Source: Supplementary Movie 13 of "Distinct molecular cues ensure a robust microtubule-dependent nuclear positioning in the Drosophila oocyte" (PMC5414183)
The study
The authors film living Drosophila egg chambers, dissected and cultured in a micro chamber, to study how the oocyte nucleus is positioned at stages 6 to 7 of oogenesis. They use 3D imaging, laser ablation and gene knockdown to test what microtubules, centrosomes and other factors do.

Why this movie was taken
It is part of the description of centrosomes in oocytes without a stated knockdown or drug treatment. Earlier in oogenesis, centrosomes from the 15 nurse cells enter the oocyte, so it may hold up to 16. Green is Mud-GFP, used here to reveal the nuclear envelope; red is Asl-tdTomato (Asterless), a centriole marker that reveals centrosomes. Single panel, fluorescence on a dark background; the anterior-posterior axis is not labelled. The printed clock runs from 0 to 380 min; the frame interval is not stated for this movie. Scale bar 10 µm.

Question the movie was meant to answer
How are the centrosomes arranged in the oocyte, and where are they relative to the nucleus over time?

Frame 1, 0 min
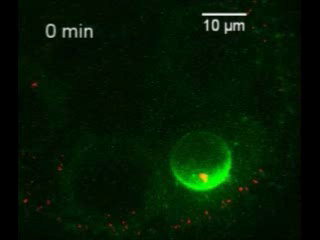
The oocyte and its 15 sister nurse cells sit inside a follicular epithelium. Known from other work, the nurse cells send centrosomes into the oocyte early in oogenesis, these cluster between the nucleus and the posterior pole at stages 5 to 6, and the nucleus then leaves a central position for the edge of the anterior membrane, pushed mainly by microtubules (review PMC10814754). Some of those microtubules come from the centrosomes, so where the centrosomes sit should influence where force acts. Asl, on the centrioles, reports this directly. Mud, a NuMA relative that can work with dynein, serves here to outline the nuclear envelope.

At the start, the oocyte nucleus is round, about 13 µm across and near the middle of the Mud-containing oocyte cytoplasm. Mud is strongly polarised, forming a thick crescent on the side facing the nearby follicle cells. The oocyte's centrosomes are gathered in one compact Asl cluster on that same side, too tight to count. The cluster falls inside the nuclear outline, probably because it lies above or below the nucleus in a projected view. The small scattered Asl spots, some paired, trace an arc that fits the centrosomes of the follicular epithelium. The axis is not labelled, but large nurse-cell nuclei lie on the other side of the oocyte, so the crescent side is very probably posterior, as described for Mud in the same review. The movie will test whether the cluster stays together and keeps this relation to the nucleus.

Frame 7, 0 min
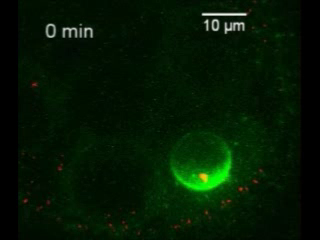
The oocyte has not visibly changed, and the clock still reads 0 min, so this appears to be the same time point held on screen. The Asl cluster, the Mud crescent and the follicle-cell centrosomes all keep their positions, but that cannot be taken as evidence that the centrosomes are stably clustered or anchored to the nucleus. The slight flicker in the dim cytoplasmic Mud signal is likewise not protein movement.

The starting arrangement therefore stands: centrosomes gathered on one side of the nucleus, the side where Mud is concentrated, rather than spread around the envelope. If they are nucleating microtubules there, which Asl alone does not show, pushing force would be applied unevenly to the nucleus. Whether the nucleus moves away from that side, and whether the cluster follows or disperses, needs later time points.

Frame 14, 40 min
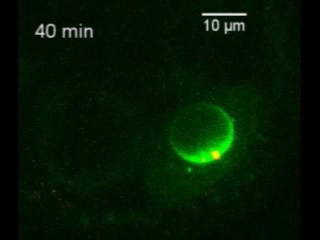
The oocyte keeps its centrosomes together beside the nucleus, but their shared position is shifting. Over 40 min the compact Asl cluster passes from well inside the nuclear outline almost to its rim and then slides along the Mud-rich side by about 20°. This supports the idea that the cluster first lay above or below the nucleus. Mud's crescent also reaches further round toward the side the cluster is approaching, so the nucleus may be rolling with its centrosomes attached, though sliding along the envelope is equally possible.

The nucleus lies about 6 µm further from where it began, in the direction away from the cluster, but the egg chamber's outer border behind it shifts by roughly 3–4 µm the same way and the gap between nucleus and border widens by only about 1 µm. Most of this step is therefore drift of the whole chamber, leaving little that pushing needs to explain.

A small focus within the crescent, close to the cluster, carries Asl as well as Mud and is probably one or a few centrosomes lying slightly apart from the group. A second Mud focus, just outside the envelope, has no clear Asl. Follicular Asl fades almost completely while the oocyte's cluster stays bright, so the focal plane has probably moved away from the follicle cells.

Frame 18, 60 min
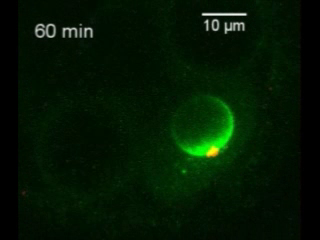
The nucleus keeps moving away from its Mud-rich, centrosome-bearing side, shifting about 2 µm in 20 min. The Asl cluster follows only about half as far, so it now sits at the nuclear rim and bulges slightly beyond it. This is the arrangement expected if centrosomes behind the nucleus organise microtubules that push it, although no microtubules are visible and some of the change could be the cluster coming round from above or below.

The cytoplasmic Mud focus does not travel with the nucleus: its gap from the envelope widens from roughly 1.5 to 4 µm. That weakens whole-chamber drift as the sole explanation, though the focus may move by itself.

The Asl cluster also looks broader and slightly lobed, from about 2 to nearly 3 µm. Probably several centrosomes are resolving, by loosening or by changing orientation, and the small focus formerly beside it may have merged with it. The centrosomes remain grouped, with no sign of dispersal around the envelope.

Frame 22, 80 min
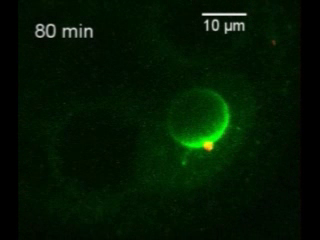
The oocyte's centrosomes now travel with the nucleus, as expected if the two are mechanically coupled. The nucleus moves another 2 µm or so in the same direction, and the Asl cluster keeps nearly the same bearing on the Mud-rich side, ending astride the envelope with about half of it outside. Mud's crescent has also narrowed from a broad cap to a thin rim. Cap and cluster have probably turned edge-on together, which favours a rolling nucleus with its centrosomes attached, although a change of focal depth could look similar.

The cluster is rounder and tighter again, so its earlier lobed shape was more likely orientation than loosening.

The gap between the nucleus and the posterior border of the egg chamber widens by 1–2 µm, so unlike the first 40 min this step is not mainly whole-chamber drift, and it fits pushing from behind modestly well. The cytoplasmic Mud focus moves about as far as the nucleus, so it may be carried in the same local flow or be linked to the nucleus. A faint Mud strand now runs from the focus toward the envelope, possibly along a microtubule bundle, since Mud can bind microtubules.

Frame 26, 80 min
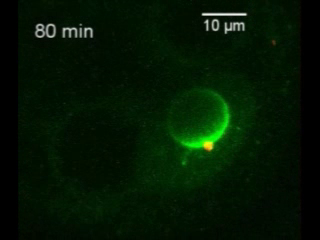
The oocyte has not visibly changed: the clock still reads 80 min, and the nucleus, Mud crescent and Asl cluster all keep their places, so this is the same time point held on screen. It says nothing about whether the nucleus has paused or the centrosomes are anchored.

The held view does show that the centrosome cluster carries Mud as well as Asl, with Mud stronger on the half touching the envelope and Asl more dominant on the half projecting into the cytoplasm. The inner overlap may simply be the Mud-rich envelope lying above or below the cluster. The outer half's Mud could be a real centrosomal pool, since Mud associates with spindle poles in dividing Drosophila cells, though blur from the bright envelope is also possible. If the cluster later separates from the envelope, its own Mud should become clear.

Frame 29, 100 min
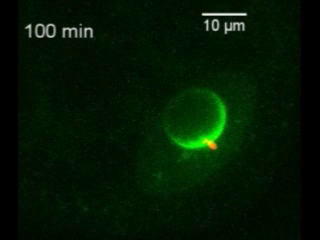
The oocyte's centrosomes stay grouped but now form a short chain, about 3 µm long, reaching from the envelope into the cytoplasm. Asl resolves a thin inner part against the Mud-rich rim and a larger outer lobe, so the cluster contains at least two centrosome groups. They have either spread along one axis or turned side-on. The outer lobe carries much less Mud relative to Asl than before, which weakens the idea of a strong centrosomal Mud pool.

The nucleus makes almost no further progress away from the cluster; it shifts about 1 µm sideways while the cluster moves slightly the other way, 10–15° around the rim. Mud's crescent does not turn with it, so sliding along the envelope now fits better than rolling with firmly attached centrosomes.

The Mud focus and strand give way to a diffuse patch beside the envelope. The neighbouring nurse-cell nucleus also loses its outline, so a changed focal plane could explain part of this.

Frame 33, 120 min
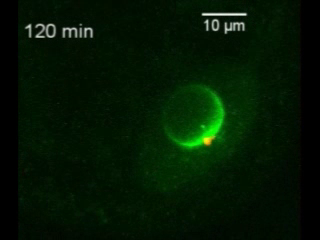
The oocyte's centrosomes draw back into a compact group against the nuclear envelope, so the short chain was a transient arrangement and not the start of dispersal. The main Asl lobe, which had projected into the cytoplasm, now sits on the Mud-rich rim, and a small extension points along the rim on the opposite side of the main lobe from the earlier thin part. The cluster has probably pivoted or its centrosomes have reshuffled, as loosely linked centrioles could under changing microtubule forces, though a turn of the nucleus in depth could look similar.

The nucleus advances less than 1 µm away from the cluster, and the centrosomes follow by about the same distance on an unchanged bearing. That fits continued coupling and gives no further support for sliding.

A small Mud focus without clear Asl appears inside the nuclear outline. It may lie on the envelope above or below, or be intranuclear. The diffuse cytoplasmic Mud patch is gone, suggesting a transient accumulation or a shifted focal plane.

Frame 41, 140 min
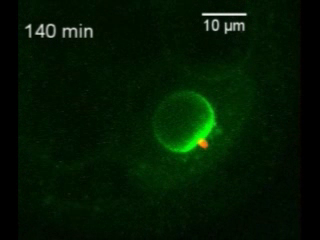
The oocyte nucleus begins to leave the middle of the oocyte, moving about 2.5 µm along the oocyte's long axis toward one end. The oocyte itself is lengthening, from roughly 33 to 35 µm, so more cytoplasm now lies on the side the nucleus is leaving. Part of the step, up to 1.5 µm, is shared by the surrounding tissue. The movement runs almost at right angles to the line from the visible centrosomes, so a push centred on them does not explain it.

The envelope also flattens where the centrosomes sit. Its Mud-rich side, rounded at 120 min, has become an almost straight stretch with the Asl cluster near its middle. This is the most direct sign so far of local compression from the centrosome side, although no microtubules are seen and turning in depth could also change the outline.

The cluster moves only about half as far as the nucleus, so its bearing changes by 10–15° toward the middle of the Mud crescent, reviving limited sliding or nuclear rotation as possibilities. The centrosomes remain together, with an inner part overlapping Mud and an outer, Asl-dominant lobe pointing into the cytoplasm again. Mud foci reappear in the cytoplasm outside this face.

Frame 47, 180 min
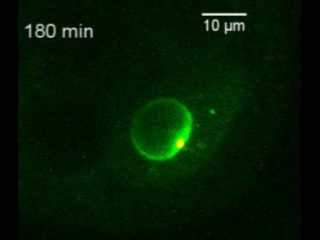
The oocyte nucleus makes one of its larger moves, about 5 µm in 40 min, and ends nearer one end of the lengthening oocyte; about half of the move is shared by the surrounding tissue. In the first 20 min it shifts about 3.5 µm at right angles to the line from its centrosomes, along the oocyte's long axis, so they are beside its path and not behind it. The Asl cluster covers less than half that distance, juts into the cytoplasm and swings about 20° along the rim. In the second 20 min the nucleus moves just over 2 µm directly away from the cluster, which now follows by more than 3 µm and ends overlapping the Mud-rich rim, just inside the outline. This suggests an elastic or intermittent link, perhaps through microtubules and dynein, rather than rigid attachment.

At 180 min the centrosomes form a single compact spot strongly overlapping Mud. They may be nestled in a shallow envelope indentation or have rolled above or below the nucleus; a projected view cannot separate these. The envelope beside them is still slightly blunted, but the broad flat face has rounded up, so any compression has probably eased.

A cytoplasmic Mud focus without clear Asl moves mainly in another direction, and its gap from the envelope widens from about 3.5 to 5 µm during the second half, so uniform drift cannot explain all the motion.

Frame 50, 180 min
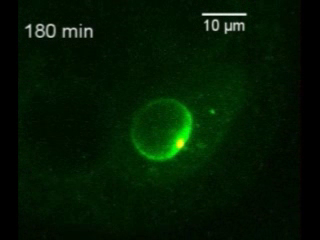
The oocyte has not visibly changed. The clock still reads 180 min and the nucleus, Mud crescent, Asl cluster and cytoplasmic Mud focus all keep their places, so this is the same time point held on screen. It cannot show that the nucleus has paused after its large move, or that the centrosomes are now docked on the envelope.

The held view does show that the oocyte has one obvious Asl focus, with no second one elsewhere around the envelope or in the cytoplasm. That fits centrosomes grouped behind the nucleus, but it does not show that all of them are there: Asl in the follicle cells has almost vanished too, so a lone centrosome that was dim or out of focus could be missed. A band of Mud-containing cytoplasm, roughly 7 µm wide, separates the cluster from the faint nearby border, leaving room for microtubules to push against, although none are labelled.

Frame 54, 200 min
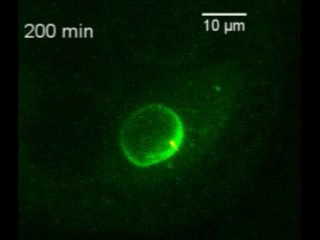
The oocyte nucleus continues along the oocyte's long axis toward one end, shifting about 2.5 µm, mostly parallel to its newly flattened face and only about 1 µm directly away from the centrosomes; roughly half of this is shared by the surrounding tissue. The Asl cluster moves a little over half as far, so its bearing changes by roughly 15°, again suggesting a loose link.

The nucleus flattens beside its centrosomes, having been almost round at 180 min. The straight stretch now lies mainly to one side of the Asl cluster and ends in a tighter bend, so if microtubules are compressing it, their force is not centred on the cluster alone. Mud looks doubled along this face, probably because the envelope is tilted or shallowly folded.

The centrosomes now form a thin streak nearly 3 µm long across the Mud-rich rim, so the compact spot at 180 min was not a stable state. Their weaker Asl may reflect orientation or focus.

If it is the same Mud focus, it travels about 5 µm toward the opposite end of the oocyte, widening its gap from the envelope to about 11 µm. That favours independent transport, cytoplasmic flow or stretching of the lengthening oocyte over shared drift.

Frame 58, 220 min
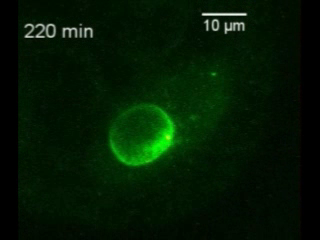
The oocyte nucleus moves about 2 µm in 20 min, almost directly away from its main visible centrosomes, as pushing from behind would predict. The outer border of the egg chamber moves by nearly as much the same way, however, and the nucleus gains no distance from it, so drift accounts for most of this step.

The centrosomes appear split. The streak gives way to one small, dimmer Asl spot 15–20° further along the rim, at one end of the flattened face, and a second, fainter Asl focus lies on the envelope about 70° away, on the other side of that face. Part of the group has probably left the focal range, leaving its edges in view, although a real temporary separation is possible. The flattened face lies between the two foci, so its offset from the brighter spot no longer argues against force applied near the centrosomes.

Mud's crescent widens into a broad patch reaching into the nuclear outline. The Mud-rich envelope has probably tilted toward a face-on view or become shallowly indented; new Mud recruitment is less likely to look like this. A tilt would fit the nucleus rolling. The cytoplasmic Mud focus, if the same one, moves another 3 µm or so, now about 14 µm from the envelope.

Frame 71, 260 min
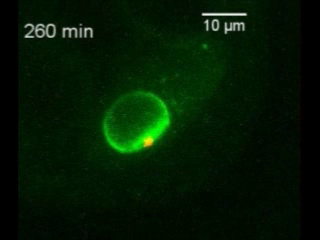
The oocyte's main centrosome group is back in view as a compact, bright Asl cluster about 2 µm across on the Mud-rich side. It lies about 50° around the envelope from the brighter small spot at 220 min, close to where the fainter focus lay. The two foci were therefore probably edges of one group, and the recovered brightness points to focal depth or nuclear turning, not bleaching.

By 240 min the nuclear envelope is shallowly dented beside the projecting cluster; by 260 min Mud forms a thick, nearly straight band with the cluster lying on it. This fits force applied near the centrosomes, though microtubules remain unseen.

The nucleus moves about 3.5 µm, nearly directly away from this cluster, but the chamber's outer border shifts at least as far in the same direction and the gap between them does not widen. Most of the displacement is thus the whole chamber moving, and the dent is better evidence of force than the motion. In the second 20 min, nucleus and cluster move together by about 2 µm and keep their bearing, and the cytoplasmic Mud focus shares much of that displacement. Relative to the oocyte, which keeps lengthening, the nucleus comes slightly nearer its own end.

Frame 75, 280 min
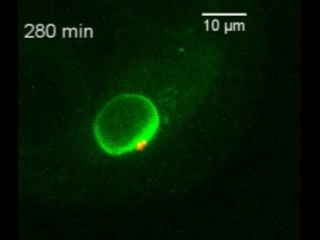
The oocyte nucleus moves about 2.2 µm in 20 min, mainly parallel to its flattened, Mud-rich face and toward the nearer end of the oocyte, and only about 0.6 µm directly away from its centrosomes. Simple pushing from the cluster therefore explains little of this step, and more than half of it is shared by the surrounding tissue. The Asl cluster goes along for roughly 1.7 µm, keeps nearly the same bearing and ends about 0.5 µm further out. It is slightly elongated, overlapping Mud on its inner side and Asl-dominant outside, which again fits a coupled but loosely held group.

The envelope relaxes away from the cluster: the sharp bend at one end of the flat face rounds up, leaving a short straight or faintly dented stretch at the centrosomes. Compression there may have become more local, though nuclear turning could look similar.

The distant cytoplasmic Mud focus, if the same one, moves about 5 µm in roughly the nucleus's direction, more than twice as far. Shared drift or cytoplasmic flow may contribute, but the focus needs additional motion. A faint Mud patch without clear Asl also appears just outside the envelope.

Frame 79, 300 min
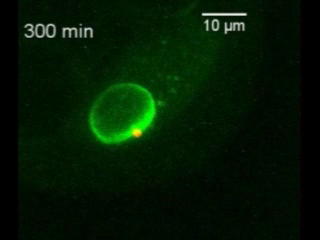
The oocyte nucleus and its centrosomes move as one unit in this step, about 2.6 µm in 20 min, almost directly away from the centrosome side. The whole egg chamber moves with them: its outer border shifts by about 3 µm the same way, the nearer cytoplasmic Mud foci go along, and the nucleus gains no distance from the border. The motion is therefore drift, and the unchanged bearing of the Asl cluster shows only that nucleus and centrosomes are carried together, not that their link has tightened.

The nucleus now lies close to one end of the oocyte, with most of the lengthened cytoplasm stretching away on its other side and a nurse-cell nucleus nearby.

The local shape is better evidence of force. The elongated cluster has become a compact, rounder spot resting in a shallow notch, where Mud bulges slightly inward and the envelope on either side stays convex. The centrosomes or microtubules around them are probably pressing on the envelope, although dynein drawing them against it, or a tilt in depth, could look similar. This supports the more local compression suspected at 280 min.

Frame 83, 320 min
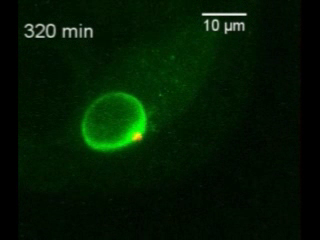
The oocyte nucleus moves roughly 2.6 µm in 20 min toward the nearer end of the oocyte, almost at right angles to the line from its centrosomes, so a push centred on the visible cluster does not explain this step. Only about 1 µm of it is shared by the surrounding tissue, so most is real movement within the oocyte, in contrast to the previous step. The Asl cluster follows for only about 0.9 µm, and its bearing swings about 20° around the envelope. Mud's thickest region barely turns, leaving the cluster closer to it. That fits the nucleus slipping past loosely held centrosomes better than rolling with them firmly attached.

The nucleus is rounder and the notch has eased into a nearly straight stretch to one side of the cluster, so local compression has probably fallen or shifted, although turning in depth could look similar. The centrosomes remain grouped but slightly uneven in outline. The former Mud foci are fainter, with diffuse Mud beside the envelope, and cannot be matched well enough to follow.

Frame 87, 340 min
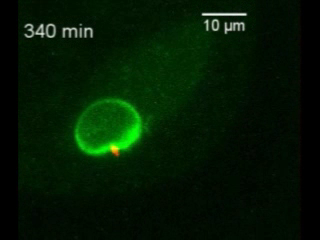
The oocyte's centrosomes shift about 40° around the nuclear envelope, one of their largest moves, and the envelope now folds inward where they sit. The Asl cluster travels about 6 µm while the nucleus moves less than 2 µm. Mud's thickest region barely turns, which favours sliding over rolling with attached centrosomes, although turning in depth or another centrosome group coming into focus could contribute.

The cluster lies in a cleft roughly 1 µm deep, between two convex lobes of Mud-lined envelope. This is the clearest indentation so far, and it formed on the stretch that was nearly straight at 320 min. Finding dents at the centrosomes again, at a different bearing from before, strengthens the case for force local to them, probably from microtubules, though dynein-based pulling remains possible. The cluster is elongated, with its Asl-dominant end pointing into the cytoplasm.

The nucleus nevertheless moves sideways and slightly toward the cluster's new side, so local pressing does not translate simply into net pushing here.

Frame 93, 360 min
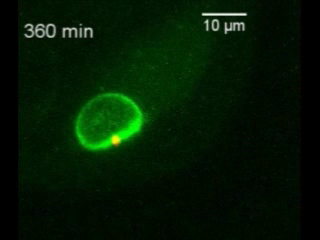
The oocyte's centrosomes press closer toward the nuclear centre, and the side of the nucleus facing them flattens broadly. The Asl cluster moves about 2.3 µm in 20 min, roughly twice as far as the nucleus, on a nearly unchanged bearing, so it closes on the nuclear centre by about 1 µm instead of sliding around the envelope. The narrow cleft opens into a long, straight or slightly concave face, leaving the nucleus D-shaped, while its opposite side stays convex.

The nucleus advances about 1 µm away from the cluster, but the chamber's border and surrounding tissue advance by as much or slightly more, so the nucleus does not move forward within the oocyte. What remains is the cluster closing on the nucleus and the changed outline. That fits compression between the centrosomes and whatever holds the nucleus in place, from microtubules pushing or from dynein drawing the two together; the motion does not choose between them, and a tilt in depth could contribute.

The centrosomes have become a compact spot lying almost wholly over Mud, so the earlier tail has probably been drawn in or turned out of view.

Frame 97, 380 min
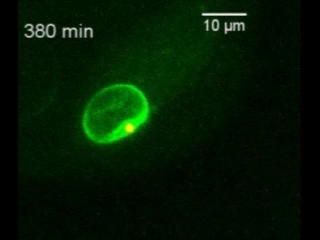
The oocyte's centrosomes now lie in an indentation of the nuclear envelope, the dent having narrowed again after the broad flattening at 360 min. Mud's inner edge bulges into the nucleus around the compact Asl cluster, while a second Mud line spans its outer side. The two lines probably mark the floor and lip of a pocket in projection, so the cluster would sit in a fold outside the envelope, not inside the nucleus. Local microtubule pushing fits, though dynein could help hold the cluster there.

The cluster travels about 4 µm and the nucleus 2.4 µm, mostly parallel to the flattened face. The surrounding tissue shifts by about 3 µm in nearly the same direction, so little of the nucleus's step is its own. The cluster's bearing shifts 20–25° toward the thickest Mud, again suggesting sliding.

Over 380 min, the nucleus has gone from the middle of the oocyte to one end of it, beside a nurse cell and the follicular wall, while the oocyte has lengthened from about 31 to at least 45 µm. The visible centrosomes remained mainly grouped on the Mud-rich, posterior side throughout, mobile but never dispersed around the nucleus. Their number, and whether they generate the force, remain unresolved.

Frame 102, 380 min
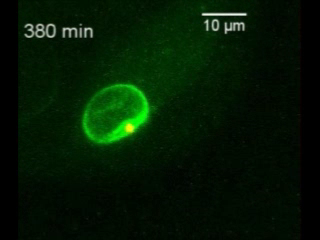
The oocyte has not visibly changed. The clock still reads 380 min, and the nucleus, its Mud-lined dent and the Asl cluster all keep their places, so this is the last time point held on screen. The nucleus sits at one end of the elongated oocyte, close to a nurse-cell nucleus, which is where an antero-lateral corner would lie, but a held frame cannot show that it has stopped there or that the centrosomes have docked in the dent.

The held view does show a faint Mud streak within the nuclear outline, running roughly parallel to the indented face. It may be a shallow fold of the envelope above or below the focal plane, which would mean the deformation extends beyond the pocket at the centrosomes, but Mud inside the nucleus could look the same. The oocyte again shows only one clear Asl focus, and the envelope opposite it stays thin and convex. The movie therefore ends with the visible centrosomes grouped where the envelope is deformed, an association that fits local pushing but does not prove it.

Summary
The oocyte holds centrosomes inherited from its nurse cells and, at stages 6 to 7, moves its nucleus to the edge of its anterior membrane, pushed mainly by microtubules that come partly from these centrosomes (review PMC10814754). Here the visible centrosomes stay mostly in one Asl cluster, usually 2–3 µm across, on the Mud-rich side, which faces away from the nurse cells and is therefore very probably posterior. At 0 min the cluster overlies a round nucleus in projection; by 60–80 min it sits at the rim. The nucleus shifts about 22 µm on screen by 380 min, but the chamber's border shifts about 20 µm much the same way, so most of that is drift. Within the oocyte, the nucleus gains only about 4 µm from the posterior border, up to 180 min, and later loses it; its clearer movement, mainly from 120 min on, is sideways from the oocyte's middle to one end while the oocyte lengthens from about 31 to at least 45 µm. Coupling looks loose: the cluster lags, catches up (140–180 min) and shifts bearing (about 40° at 340 min). It briefly forms a chain (100 min), a streak (200 min) and two foci (220 min), then compacts. The envelope flattens at 140 and 200 min, notches at 300 min, clefts at 340 min and is dented around the cluster at 380 min. Pushing probably explains the dents, though microtubules are unlabelled.

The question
The movie answers this partly. The arrangement is fairly clear: the visible centrosomes are clustered, not spread around the envelope, and lie against the nucleus on its Mud-rich, probably posterior side. The frames at 0, 80, 180, 300 and 380 min each show one obvious Asl focus there. A companion movie of the same paper shows a different oocyte with many separate Asl spots around the nucleus, described by the authors as a more scattered pattern seen in 8% of cases, so the compact cluster appears to be the usual state. The cluster is mobile and can elongate (100 and 200 min). At 220 min two foci about 70° apart replace it, so single centrosomes could be missed. Centrosome number and depth remain unresolved. Several of the nucleus's sideways steps (140, 160 and 320 min) run at right angles to the line from the cluster, so a push centred on it does not explain them. Dents at the cluster (300, 340 and 380 min) associate centrosomes with deformation but do not show that they cause it.

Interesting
Mud becomes less polarised. At 0 min the envelope opposite the cluster is barely marked; by 380 min Mud there is about twice as bright and outlines the whole nucleus, though still thickest near the cluster. Background fades meanwhile, so a general brightening is not the cause. Mud may redistribute along the envelope, or the nucleus may have turned. Moderately sure of the change, unsure of the cause. Compare Mud with a uniform nuclear-pore marker in 3D, and photobleach one side.

The nucleus travels along the oocyte's long axis, close to the nurse-cell side, and ends at one end. This may be the slide along the anterior membrane known from other oocytes (PMC10814754), or partly the oocyte growing away from a nucleus held in place. Fairly sure of the final position, unsure of the route. A membrane marker and drift-corrected 3D tracking would tell.

Mud foci without clear Asl appear in the cytoplasm (80, 180 and 300 min), sometimes moving differently from the nucleus. They could be Mud carried on microtubules or dim centrosomes. Fairly sure they are real, unsure of their identity. Track them with a microtubule label and a second centriole marker, then depolymerise microtubules.

The cluster moves around the envelope and changes shape, suggesting an elastic tether and loose links between centrosomes. Moderately sure, because turning in depth can mimic both. Track centrosomes and nuclear landmarks in 3D, then reduce dynein or linker proteins and ablate the cluster to see whether the dent relaxes.

